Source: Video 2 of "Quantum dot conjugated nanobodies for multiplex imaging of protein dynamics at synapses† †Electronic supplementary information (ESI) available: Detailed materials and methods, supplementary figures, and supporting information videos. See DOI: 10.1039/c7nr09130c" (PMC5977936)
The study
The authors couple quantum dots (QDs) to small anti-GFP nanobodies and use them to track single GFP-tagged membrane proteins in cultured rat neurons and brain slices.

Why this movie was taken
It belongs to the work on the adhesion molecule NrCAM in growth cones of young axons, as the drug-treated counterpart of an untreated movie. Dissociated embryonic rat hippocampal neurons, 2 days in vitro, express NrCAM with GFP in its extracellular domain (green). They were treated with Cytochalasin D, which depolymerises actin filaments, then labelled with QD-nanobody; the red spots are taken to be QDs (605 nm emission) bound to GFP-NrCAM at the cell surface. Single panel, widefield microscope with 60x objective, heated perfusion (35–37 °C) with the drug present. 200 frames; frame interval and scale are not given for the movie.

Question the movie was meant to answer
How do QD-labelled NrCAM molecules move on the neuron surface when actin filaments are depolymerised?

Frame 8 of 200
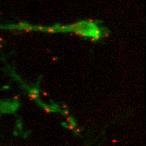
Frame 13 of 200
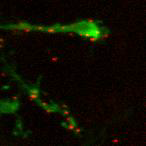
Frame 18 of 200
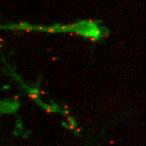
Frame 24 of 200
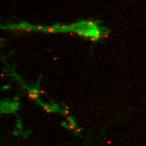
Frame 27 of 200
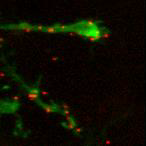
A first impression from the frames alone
A NrCAM receptor apparently makes a round trip between the same two holding sites. A mobile spot separates from the confined mid-shaft QD, makes short excursions (frames 12-32), reaches the branch point by about frame 41 and merges into the cluster. Later a spot leaves the cluster (165-173), crosses the same stretch (177-184) and stops beside the same mid-shaft QD. Between these trips, few QDs stay for long on the shaft between the two places. Inference: NrCAM moves in a stop-and-go pattern between discrete, long-lived binding patches that survive actin loss, rather than being uniformly slowed. Ankyrin/spectrin patches, substrate adhesions or NrCAM clusters could form them; ankyrin binding of L1-family tails is established. Identity through the cluster phase (about frames 52-165) is not secure.

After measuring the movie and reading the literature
A wandering labelled spot; two-site holding not shown
In one drug-treated nerve process, a bright spot taken to be a labelled NrCAM adhesion molecule travels to a cluster and a similar spot later comes back, but it pauses between the two supposed holding places and nothing measured shows that it is held at either.

The holding-site claim needs one molecule followed through the cluster, pauses of many molecules mapped to the same places, and a marker for the patches. None can be had from this movie. What can be counted is three excursions on one process of one drug-treated field: one to the cluster, one abortive, one back.

The movement is real. A kymograph, individual frames and two-spot fits show a red spot first seen distal to the immobile mid-shaft QD. It passes that QD, wanders on its proximal side until about frame 29 and reaches the branch-point cluster by about frame 38-42. From about frame 162-166 a spot leaves the cluster, lingers halfway for twelve frames, and comes near the mid-shaft QD by about 184. Intermediate positions exclude fixed QDs shining in turn; drift is negligible.

The stops do not match two holding sites. The spot stays 0.8-1.0 um from the mid-shaft QD, its two stays there are centred 0.5 um apart, and by frames 195-200 it is moving away; its longest return pause lies 2.7 um from that QD. The cluster's brightness gives no clean step when the spot enters, so outward and return spots may be different QDs. The immobile QD is no steadier than one lying off any visible process.

Is ordinary diffusion enough? Pause length, fastest run and concentration in one zone are each unremarkable for a random walk (27%, 20% and 19-35%). Against it, pause and run together are uncommon (4%), and the outward leg is more persistent than expected: its MSD exponent of 1.43 arises in only 2-5% of random walks even after allowing for full camera blur, an assumption about exposure. The fast stretch, about 3 um/s, occurred once and was selected afterwards. The dwell test would detect simulated traps only 16-42% of the time. So diffusion is the most likely account (about 55%), a partly directed or motor-driven slide is a serious rival (about 22%), and holding patches are unsupported rather than excluded.

The nearest opened paper is the source itself. It describes brief confinement followed by fast movement in untreated cells, and Fig. 2c plots coloured track fragments on this stretch. Its 2-px linking gate is exceeded by 12 of 68 steps here. Other opened work shows confined and mobile adhesion molecules and models skeletal confinement. What is left as new is one description, with cause, identity and drug effect untested.

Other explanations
1. Partly directed slide, or internalised QD on a motor: about 22%. For: about 2.9 um at about 3.0 um/s in frames 29-37, all steps one way, and the raised exponents above. Against: 1 of 3 excursions, window picked afterwards; a random walk gives such a run in 7-31% with blur. Location not testable.
2. Long-lived NrCAM-holding patches (first reader): about 13%. For: two stays near the mid-shaft QD; 6 of 10 other spots fitted stay within about 0.4 px SD. Against: stays are offset from the fixed QD and 0.52 um from each other, one pause lies between the sites, concentration and pause length are ordinary for a random walk. The fixed mid-shaft QD is as still as one of those six, lying off any visible process and probably on glass (SD 0.36/0.18 against 0.38/0.26 px), so immobility alone does not identify a held receptor. Low power; not excluded.
3. Unspecific or loosely attached QD on the process: about 5%. The paper reports some unspecific QDs in slices (Figs S4, S5 captions); Fig. S2 shows a few QDs on cells lacking surface GFP.
4. Fixed QDs blinking in turn, drift or codec artefact: under 5% together.
Separate point: whether outward and return spots are one QD or two is undecided under every account.

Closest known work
PMC5977936 (source, opened): nearest. Same field and tracks; reports brief confinement then fast movement, in untreated cells. Left as new: only a description of 3 excursions between a cluster and mid-shaft in one process under the drug.
PMC6946565 (passages opened): single-molecule N-cadherin in growth cones has confined and mobile fractions; different protein, no such revisit in the passages read.
PMC6497228 (passages opened): simulation in which axonal actin rings and spectrin confine membrane proteins; theory at about 190 nm spacing, not micrometre pauses.
PMC12681835, PMC3759449 (abstracts only): NrCAM binds ankyrin; makes patches plausible.
PMC8394669 (abstract only): method for detecting transient trapping.
Reference 26 (NrCAM bead study) was not found and not read.

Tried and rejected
Blinking of fixed QDs and drift: rejected. Cluster intensity as proof of one QD entering or leaving: inconclusive. Subtraction tracker alone: 13 and 3 false detections in two 44-frame quiet windows, so positions were refitted. My first return MSD exponent, 0.56, came from a bad fit at frame 165 and is withdrawn; without that frame it is 1.13. Frame 17 was interpolated. First random-walk null ignored camera blur and rejected a simple walk on step correlation; with blur the correlation is ordinary but exponents stay borderline. Power check 16-42%. Untreated D about 0.31 um2/s: one track, assumed 0.3 um/px, no drug comparison made.

